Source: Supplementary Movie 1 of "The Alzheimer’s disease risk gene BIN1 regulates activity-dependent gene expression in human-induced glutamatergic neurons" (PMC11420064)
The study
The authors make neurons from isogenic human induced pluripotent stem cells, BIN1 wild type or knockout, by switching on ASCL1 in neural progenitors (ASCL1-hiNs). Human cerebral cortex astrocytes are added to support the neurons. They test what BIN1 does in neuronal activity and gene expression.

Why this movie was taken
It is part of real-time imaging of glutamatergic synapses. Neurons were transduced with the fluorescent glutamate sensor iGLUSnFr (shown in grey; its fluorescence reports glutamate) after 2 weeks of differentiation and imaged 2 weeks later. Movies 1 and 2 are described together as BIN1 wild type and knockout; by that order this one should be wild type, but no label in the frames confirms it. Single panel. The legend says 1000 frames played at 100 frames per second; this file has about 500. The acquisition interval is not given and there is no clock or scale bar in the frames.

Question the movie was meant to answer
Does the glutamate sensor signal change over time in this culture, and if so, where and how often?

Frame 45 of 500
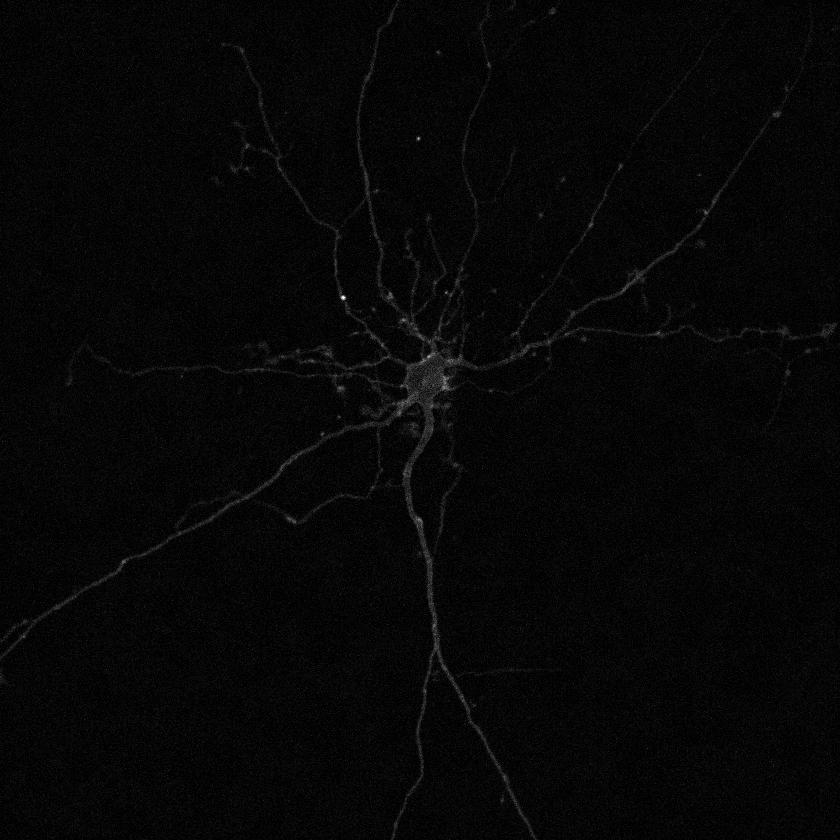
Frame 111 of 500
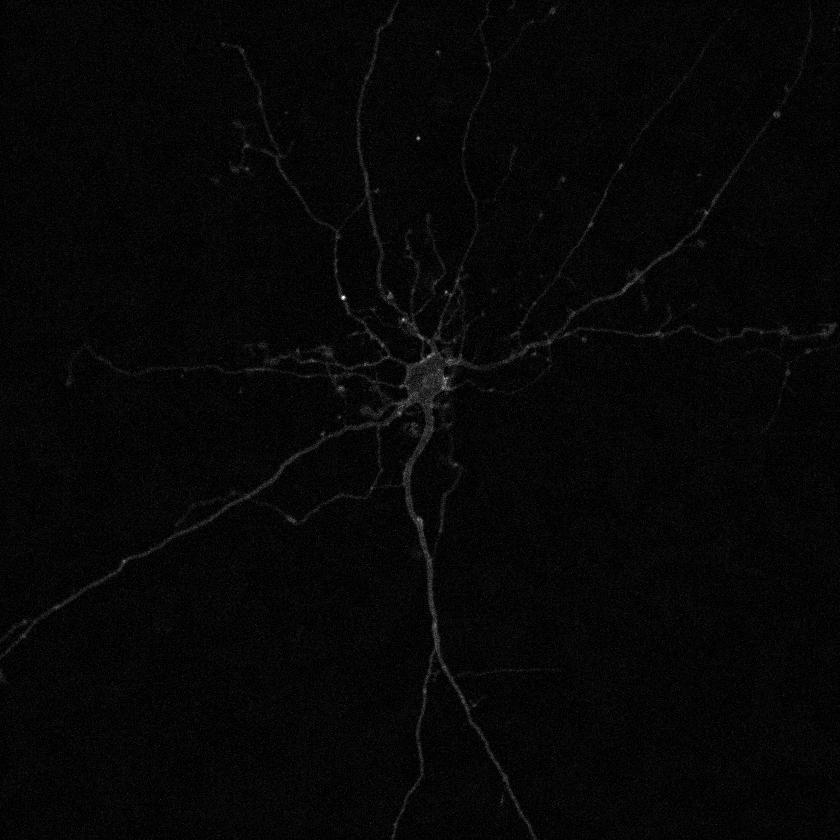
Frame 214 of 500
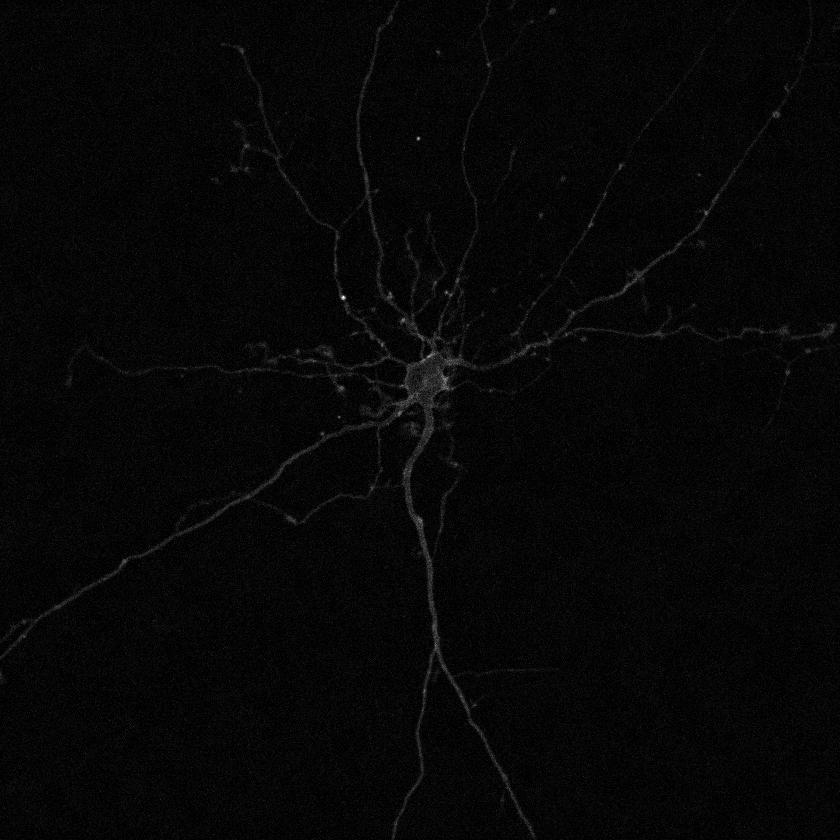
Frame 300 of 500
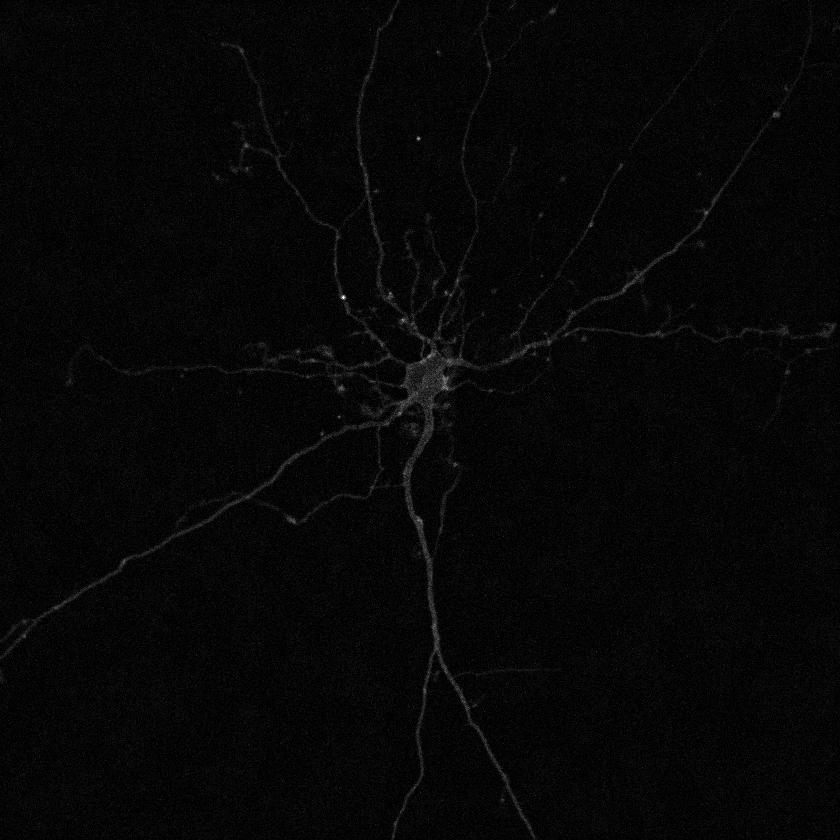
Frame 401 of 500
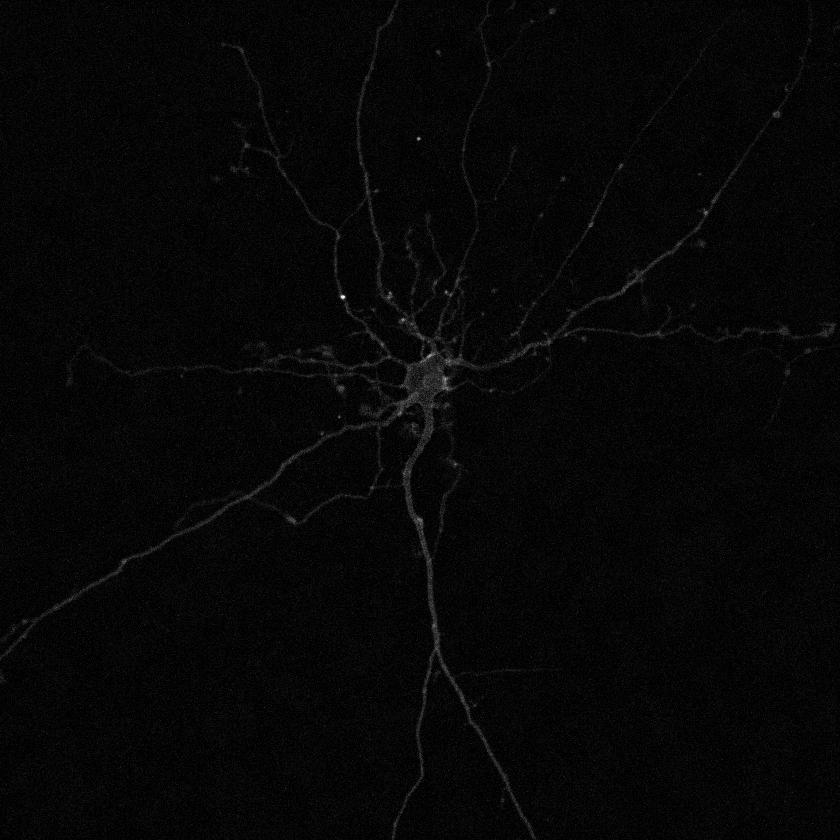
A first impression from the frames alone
Clock-like arbor-wide glutamate sensor waves in one human induced neuron. The frames and notes give eleven whole-arbor rises of about 8 to 9%, with peaks near frames 40, 76, 117, 161, 199, 240, 283, 329, 372, 415 and 458. The kymograph shows matching faint bright bands at the soma. Successive peak gaps run only from 36 to 46 frames, with the last three all near 43. Spontaneous bursts in neuronal cultures are often more irregular, so such even timing suggests a pacemaker: one intrinsically bursting input, a network paced by excitation and slow recovery, or autaptic feedback. A periodic instrument change is a real alternative. Dark cell-free background would stay flat even if excitation oscillated, because it contains almost no sensor, so flat background alone does not exclude it. The unequal rise between branches is the stronger argument for glutamate.

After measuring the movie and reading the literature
Regular network bursts seen as glutamate pulses
About every eight seconds a glutamate sensor on one human neuron brightens nearly at once across most of the cell, probably because the surrounding culture fires in the rhythmic bursts that the authors already recorded with electrodes.

What was not tested comes first: no blocker, inert-fluorophore control or electrode recording exists for this field, so the source of the rhythm is inferred.

What is seen is solid. In Movie 1 the sensor on one neuron brightens 11 times in 500 frames, by 7-9%, with a quick rise and slower fall. The 10 intervals average 41.8 frames with a coefficient of variation of 0.07. All 9 measured regions rise in 11 of 11 events, and 200 of 280 blocks pass a significance test that 0 of 280 pass at a shifted time. Response ranges from 12% near the soma to 3% in far branches, in a pattern that repeats between odd and even events and does not follow brightness. It is not a visible wave: five well-measured regions rise together, while distal branches are too noisy to time.

An instrument cycle fits poorly. The brightest debris in Movie 2 changes by 0.7 +/- 0.8% while the arbor changes by 9.4%, and drift is below 0.1 pixel. One other bright detached spot rises 3.5% in 10 of 10 events; it may be labelled membrane, but this is unknown.

At 200 ms per frame the period is 8.35 s. The paper's electrodes show wild-type bursts every 8-10 s (Fig. 4G-I; Supp. Fig. 7). The simplest account is that glutamate from network bursts bathes the cell. Evidence against a tight match: the wild-type calcium movie has large events every 23 s, less regular, joined reliably by only 48 of 250 cell-like spots. A bursting labelled cell sensing its own release is not excluded, and no special pacemaker is shown.

The kind of event is known. In mouse cultures glutamate rises with each synchronous burst (PMC8153059), and human iPSC co-cultures make regular network bursts (PMC11067005). The source plots only sensor spot and event counts. What is left is a glutamate view, in a human induced neuron, of a rhythm the source already reports.

One loose end: Movie 2, knockout by order, is equally regular (10 events, 10.2 s, 0.07), although the text calls knockout spikes randomly distributed. Fig. 6M itself shows some periodic knockout units, while Fig. 4 shows little rhythm. With one field per genotype and no labels, this is a hint. Measuring interval regularity in all recorded sensor fields would test it.

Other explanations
1) Periodic excitation, gain, focus or video artefact: about 3%. Against: brightest debris stays at 0.7 +/- 0.8% while the arbor rises 9.4%, amplitude is independent of brightness, no event-locked drift, different periods in two fields. For: one bright detached spot does rise 3.5%; it may be labelled membrane, but its identity is unknown. 
2) The labelled cell is the pacemaker or senses its own release: about 13%. For: largest response near the soma. Against: synchronous multi-cell calcium events in the same culture type. Not excluded; Movie 1 shows only one labelled cell. 
3) Astrocyte release or uptake as the primary clock: about 4%. Not tested; the fast rise and electrode rhythm favour neurons. 
4) Chance run of irregular bursts: small; CV 0.07 in 2 of 2 sensor movies, though movies may have been chosen as good examples.

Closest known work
Nearest: the source, PMC11420064 (opened): same cultures, the 8-10 s rhythm by electrodes in WT. PMC8153059 (passages opened): iGluSnFR plus electrodes in mouse cortical cultures; glutamate rises with each synchronous burst and falls back, decay 0.26 +/- 0.11 s in 8 cultures; bursts more periodic under bicuculline. Same phenomenon; differs in species, sensor on astrocytes, faster decay. PMC11067005 (passages opened): human iPSC neuron-astrocyte cultures with regular synchronous bursts at 5 weeks, burst frequency reduced by AMPA or NMDA block; electrodes only. Not opened: PMC9129874, PMC9917459. Left as new: the period and cell-wide extent of the pulses in a human induced neuron carrying the sensor, not found plotted in the papers read.

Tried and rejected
Illumination, gain, focus, drift, duplicate frames: tested, not supported, with one bright detached spot in Movie 2 against. Travelling wave: not resolved; distal timing too noisy to exclude. Local synaptic events between pulses: none at 6 SD, but injected events of 20% dF/F were found only 12% of the time and of 50% only 77%, so uninformative. Slowing of the rhythm and interval-amplitude link: not significant with 10 intervals. 'Whole-field' calcium synchrony: narrowed after counting spots. KO calcium rhythm as 'more regular than WT': bootstrap ranges overlap (0.07-0.18 against 0.11-0.26), dropped.

